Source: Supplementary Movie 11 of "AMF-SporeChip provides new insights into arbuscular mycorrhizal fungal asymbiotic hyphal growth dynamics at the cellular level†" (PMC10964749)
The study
The authors built a transparent PDMS-on-glass microfluidic device that traps spores of arbuscular mycorrhizal fungi. Hyphae grow from the spores, without a host plant, into a liquid-filled channel about 10 µm high containing micron-sized obstacles, and are filmed live.

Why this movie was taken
It is one of the time-lapses of how hyphae explore the chip, both at obstacles and in open space. It shows Rhizophagus irregularis strain MUCL 41833, unstained, in one field by phase contrast. In this contrast, hyphae filled with cytoplasm look bright and empty ones look dark. The outlined angular shape at the left edge is an obstacle; its design type is not stated. The recording lasts 92 h 30 min, with a printed clock (hh:mm:ss). The stated interval is 15 min, but the file has 186 frames, so they are probably about 30 min apart. Scale bar 100 µm.

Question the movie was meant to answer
How do a hypha and any parts arising from it behave over several days, in open space and near an obstacle, and what happens to their contents?

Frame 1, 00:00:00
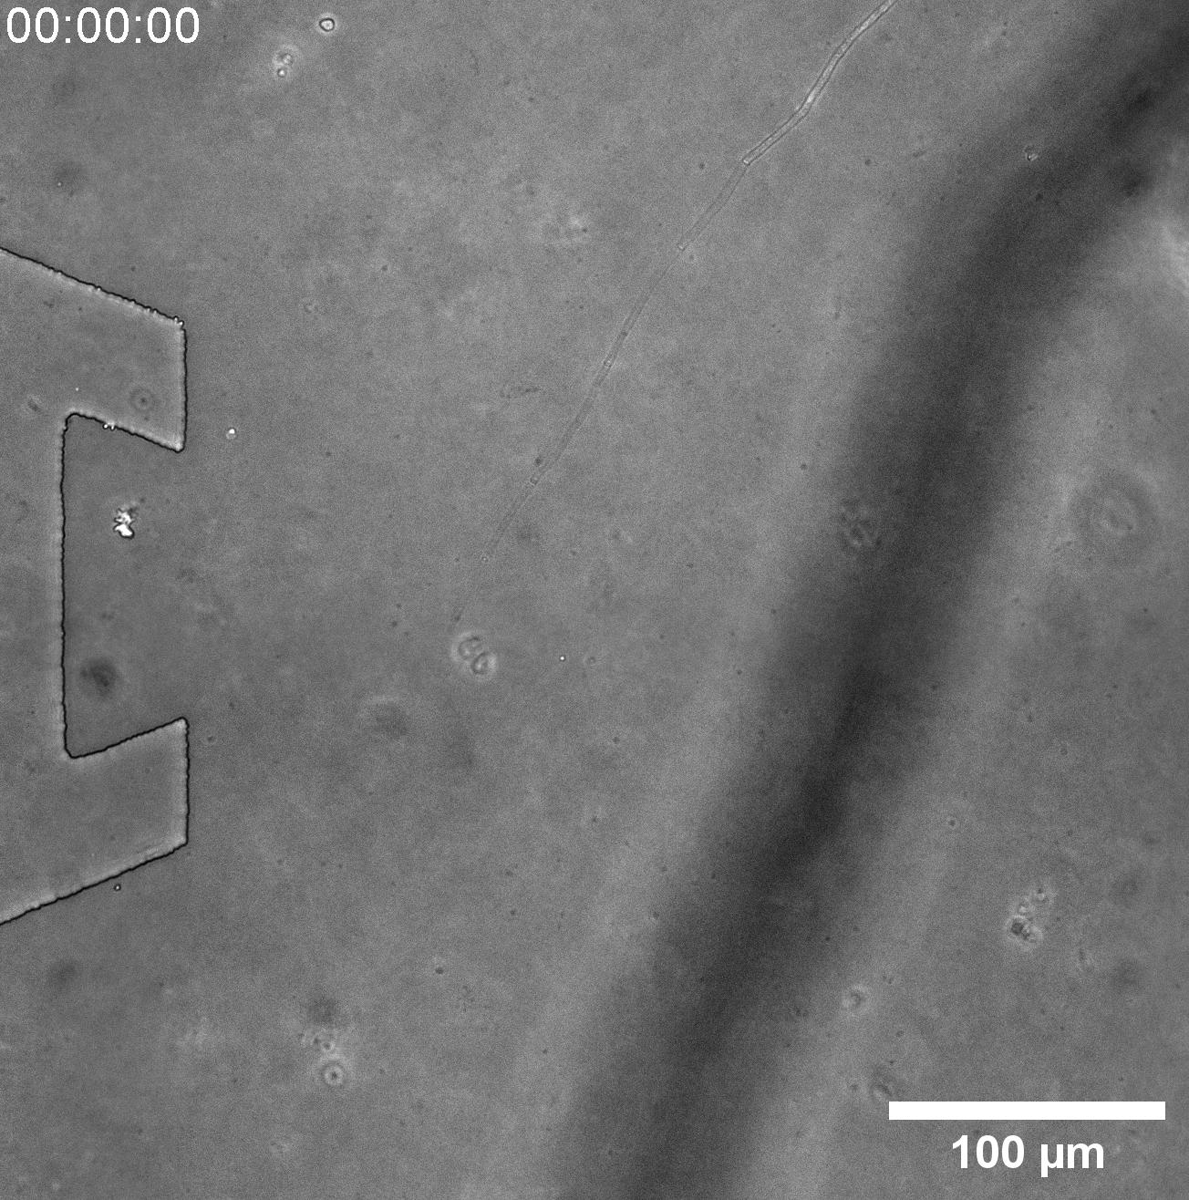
Rhizophagus irregularis is an obligate symbiont: a germinating spore spends its stored lipid and glycogen on exploratory hyphae and, without a root, cannot sustain growth for long. Each hypha is a tube of shared cytoplasm containing many nuclei and largely without cross-walls. Its tip extends by secreting membrane and wall material, while cytoplasm and organelles stream along behind it. In other studies of these fungi, a hypha that finds no host withdraws its cytoplasm toward the spore and seals the vacated tube with successive septa, saving its contents for regrowth or branching elsewhere. The experiment asks how these choices play out over days, in open space and beside an obstacle.

The single hypha here seems to have retracted already. Its stretch nearer the edge of the field, presumably toward the spore, is bright and therefore still holds cytoplasm, but this ends abruptly at what looks like a septum. Beyond it, roughly 170–200 µm of thin, faint tube continues into open space, marked at about 40–50 µm intervals by fine crossbars, probably retraction septa. That spacing suggests stepwise withdrawal, though one frame cannot show the process. The living end now lies at the boundary between filled and empty tube, and no hypha touches the obstacle.

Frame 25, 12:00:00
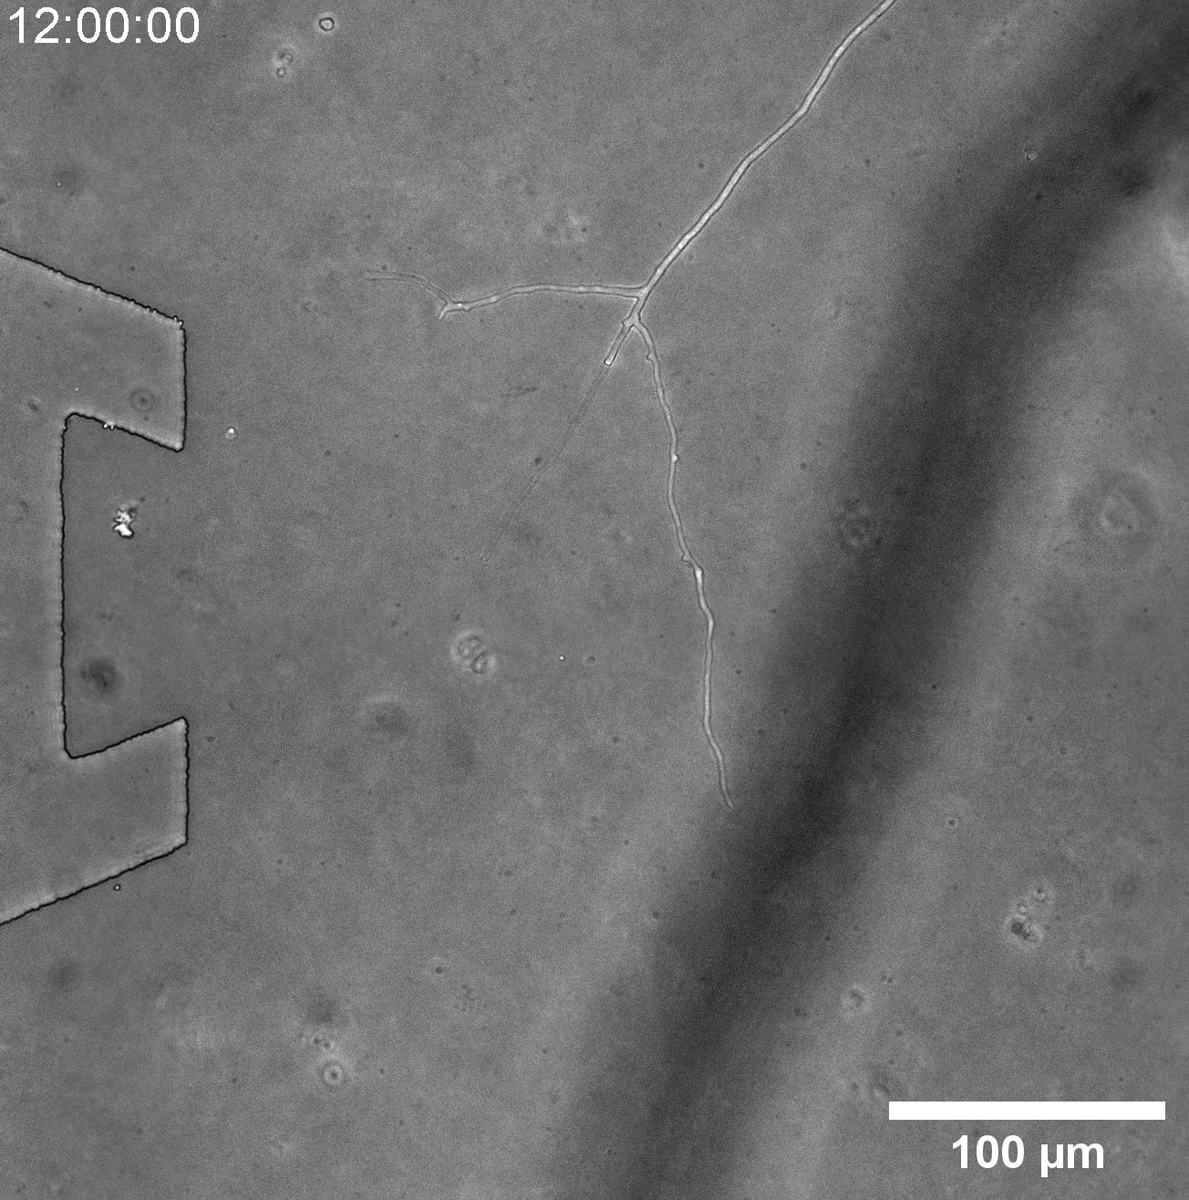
The fungus has reversed its retraction and is reinvesting cytoplasm in exploration. The dull terminal stretch brightened over the first three hours. Filled hypha then advanced about 90 µm along the vacated tube by 05:30, passing the end wall and the next crossbar and stopping at the one beyond, while the tube farther out stayed empty. If those crossbars are septa, they were not a permanent seal here. Other work reports that these fungi can repopulate abandoned hyphae by removing septa (PMC12712441), but regrowth through the old tube would look the same in this contrast.

With that path blocked or abandoned, two lateral branches arose 20–30 µm behind the stop, consistent with turgor and secretory vesicles being redirected to new tips. One grew about 75 µm toward the obstacle by 08:00 and paused with a forked-looking tip. A thinner outgrowth left that tip by 09:30, reached roughly 30 µm with a plug of bright contents at its end from 10:30 to 11:30, and was empty by 12:00. The other has grown about 160 µm further into open space since 08:00, at up to 55 µm/h with a brief halt near 10:00. Neither touches the obstacle, so contact did not trigger the branching.

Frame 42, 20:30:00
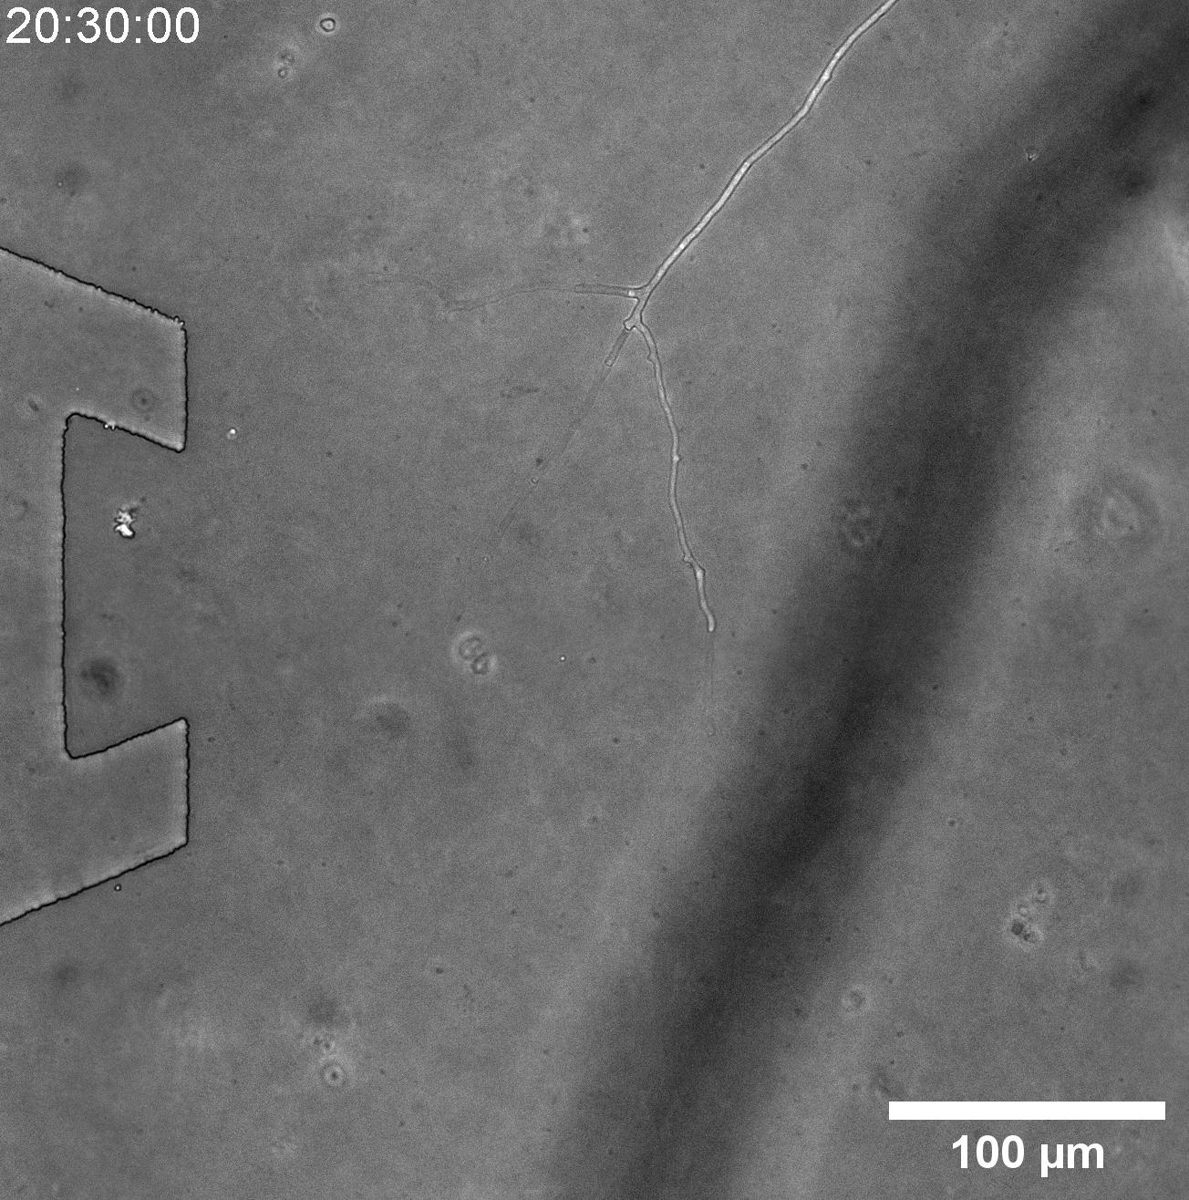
The fungus has switched back from exploring to salvage, withdrawing cytoplasm from all three ends. The long branch grew about 35 µm more by 13:00, no slower than before, and then stopped. Its filled end retreated about 100 µm by 16:30, pausing at two stops on the way, each 25–40 µm from the next, and has held since at a sharp, rounded boundary that is probably a new septum. A faint crossbar remains in the emptied tube at the last stop, about 37 µm beyond, close to the spacing of the old tube's crossbars. Retraction therefore looks stepwise here, perhaps with a septum at each stop.

The branch facing the obstacle drained in steps too: its filled end waited from about 14:00 to 16:00 and again from 17:00 to 19:00, then reached near its base. The old stub emptied to the junction by 13:00, while the parent hypha stays filled.

The shared cytoplasm, with its nuclei and lipid, is presumably being pulled back toward the spore. Lack of a host signal or limited reserves could explain this, but the movie shows no trigger. Obstacle contact is not one, since no branch touched it.

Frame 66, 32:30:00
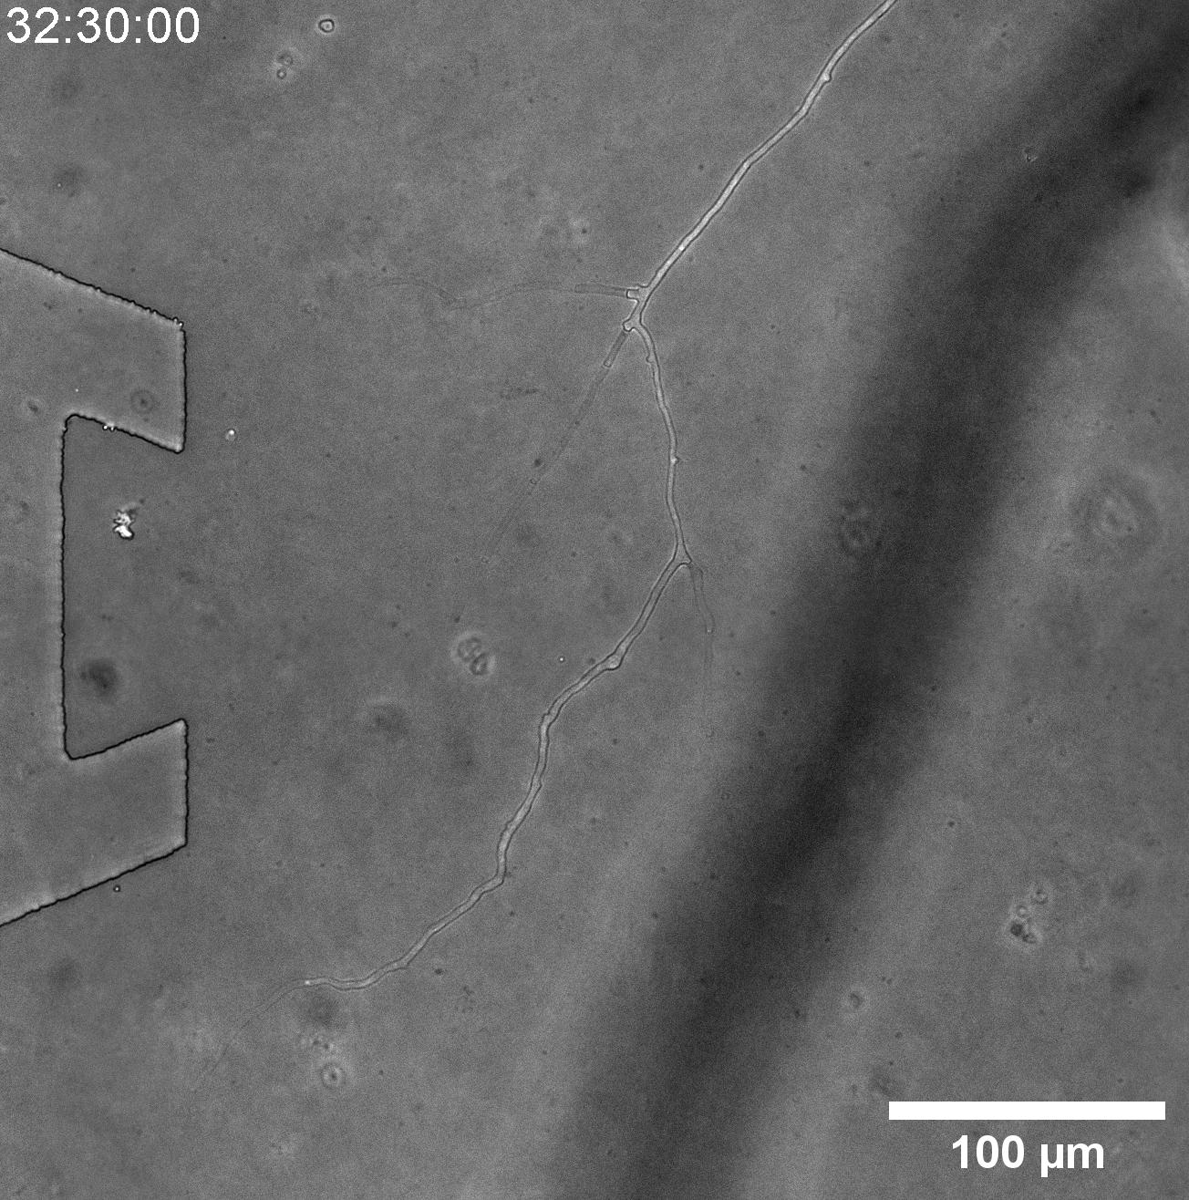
The fungus has launched a second round of exploration, and by the end it is already withdrawing. A new branch emerged by 22:30 about 30 µm behind the sealed end of the long branch, close to the subapical position of the earlier pair. A blocked end therefore seems to redirect growth to the tube just behind it. The new tip paused and swelled at 24:00, turned, and had grown about 270 µm in all by 30:30, mostly at 30–50 µm/h. A bright swelling still marks the pause.

Meanwhile the sealed end segment beyond the new branch began to hollow at about 26:00 and had emptied back to the fork by 28:30. Its contents may have fed the new branch, but its volume is small, so most cytoplasm probably streamed from the parent hypha. The crossbar at its former end persists in the empty tube, which supports a septum.

By 32:30 the new branch's filled end had retreated about 50 µm, leaving a faint tube. Behind it the hypha looks duller and more hollow, suggesting its cytoplasm is thinning. It never touched the obstacle, so contact did not trigger this retreat either.

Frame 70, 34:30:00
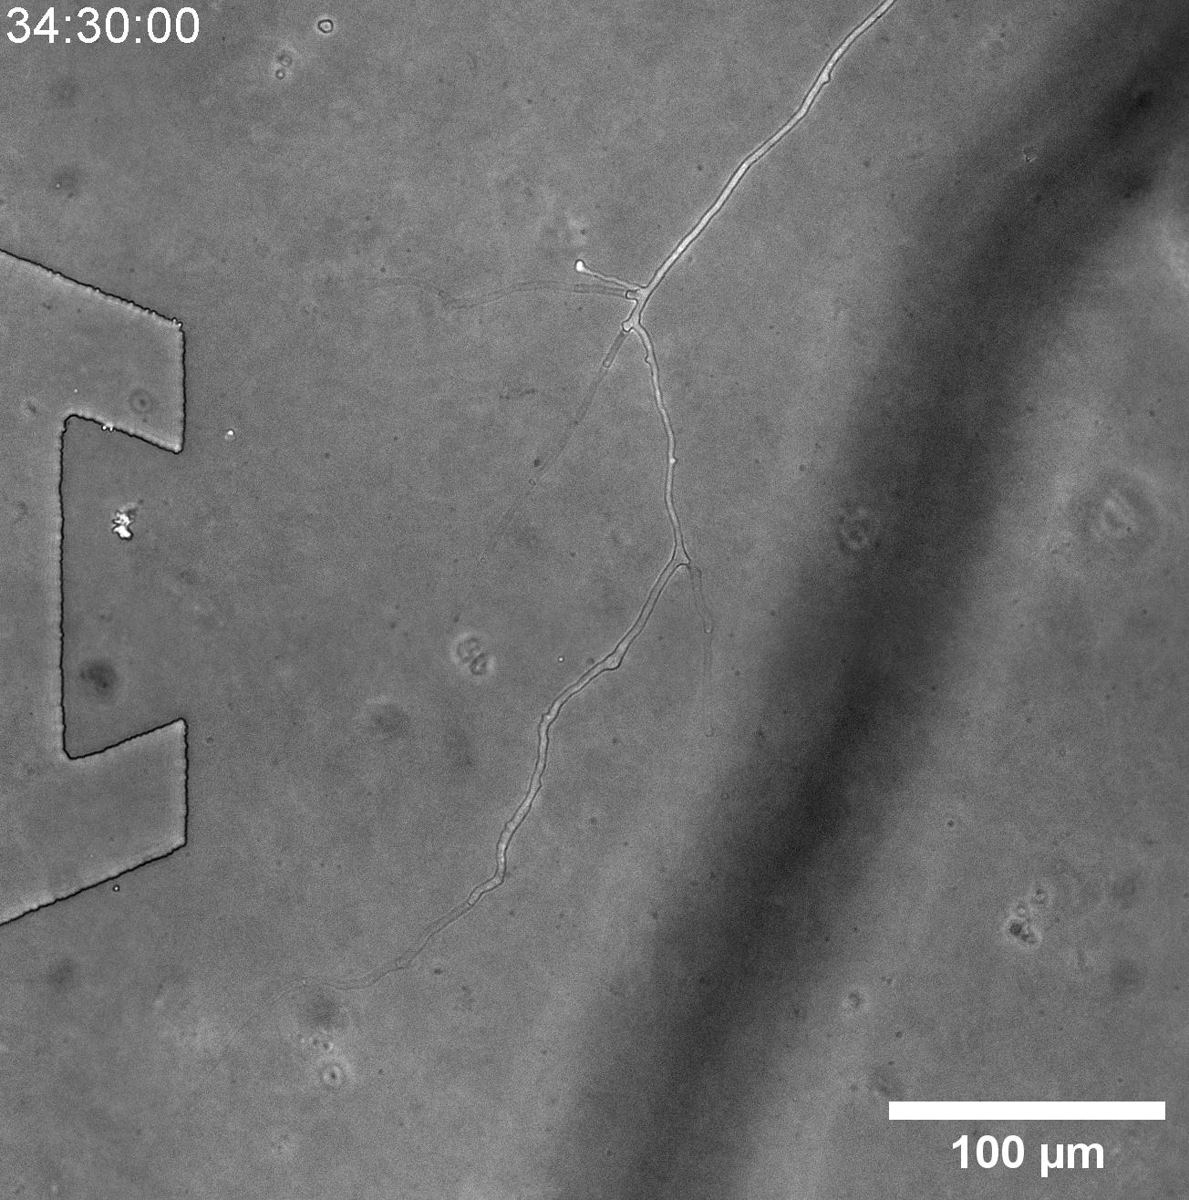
The fungus is now salvaging and exploring at the same time, withdrawing cytoplasm from the distal branch while opening a new tip nearer the presumed spore. The filled end retreated about 70 µm in 2 h, roughly as fast as this branch had grown. It stood as a sharp, refractile edge at 32:30, 33:30 and 34:30, about 35 µm apart, but looked tapered at 33:00 and 34:00. Faint marks remain in the empty tube at the two earlier stops. Together with the pauses in the first retractions, this supports stepwise withdrawal, perhaps with a septum laid down at each stop.

Meanwhile a side branch that was only a small bud at 32:30 lengthened from the parent, right beside the sealed base of the emptied branch, and reached about 25 µm by 34:00. It then barely lengthened, and its tip became a bright knob, either swelling as polar growth paused or turning in depth. Recovered cytoplasm may be feeding this branch, though its path is not traceable here. The branch is still far from the obstacle.

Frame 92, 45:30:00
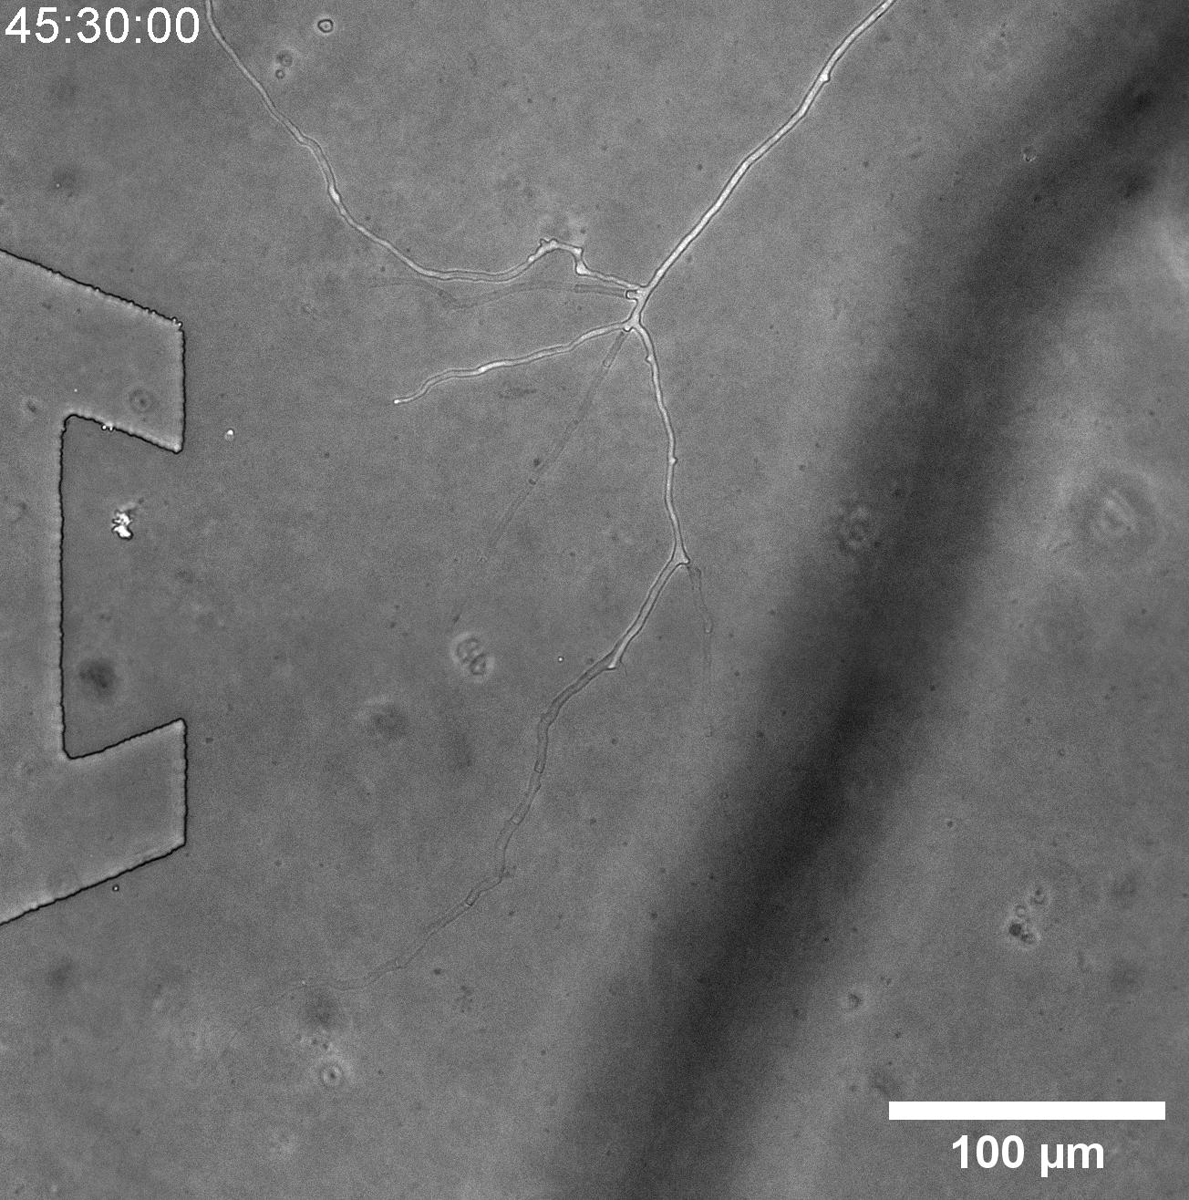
The fungus moved its investment to new tips near the parent junction, and then briefly drew back and returned at two ends at once. The knob was a pausing tip: growth resumed through a tight bend by 35:00, hesitated near 36:30, then ran at about 30–35 µm/h until this branch left the field by 42:30. A second branch emerged by 37:30 at the sealed base of the old stub and grew about 90 µm toward the obstacle by 41:00. Its end then emptied over some 20 µm by 42:30, stayed empty until 44:00, and refilled to the former tip by 45:30. It is about 80 µm from the obstacle.

The distal branch's filled end withdrew another 100 µm or so by about 40:00, to the swelling where its tip had paused at 24:00. A short spur there emptied as the filled end slipped a further 14 µm by 42:00, then came back to the swelling by 45:30. Matching timing at two separate ends suggests a change in pressure or supply shared through the parent rather than local decisions. Roughly 300 µm of new hypha exceeds the length emptied, so the still-filled parent probably supplied much of the cytoplasm.

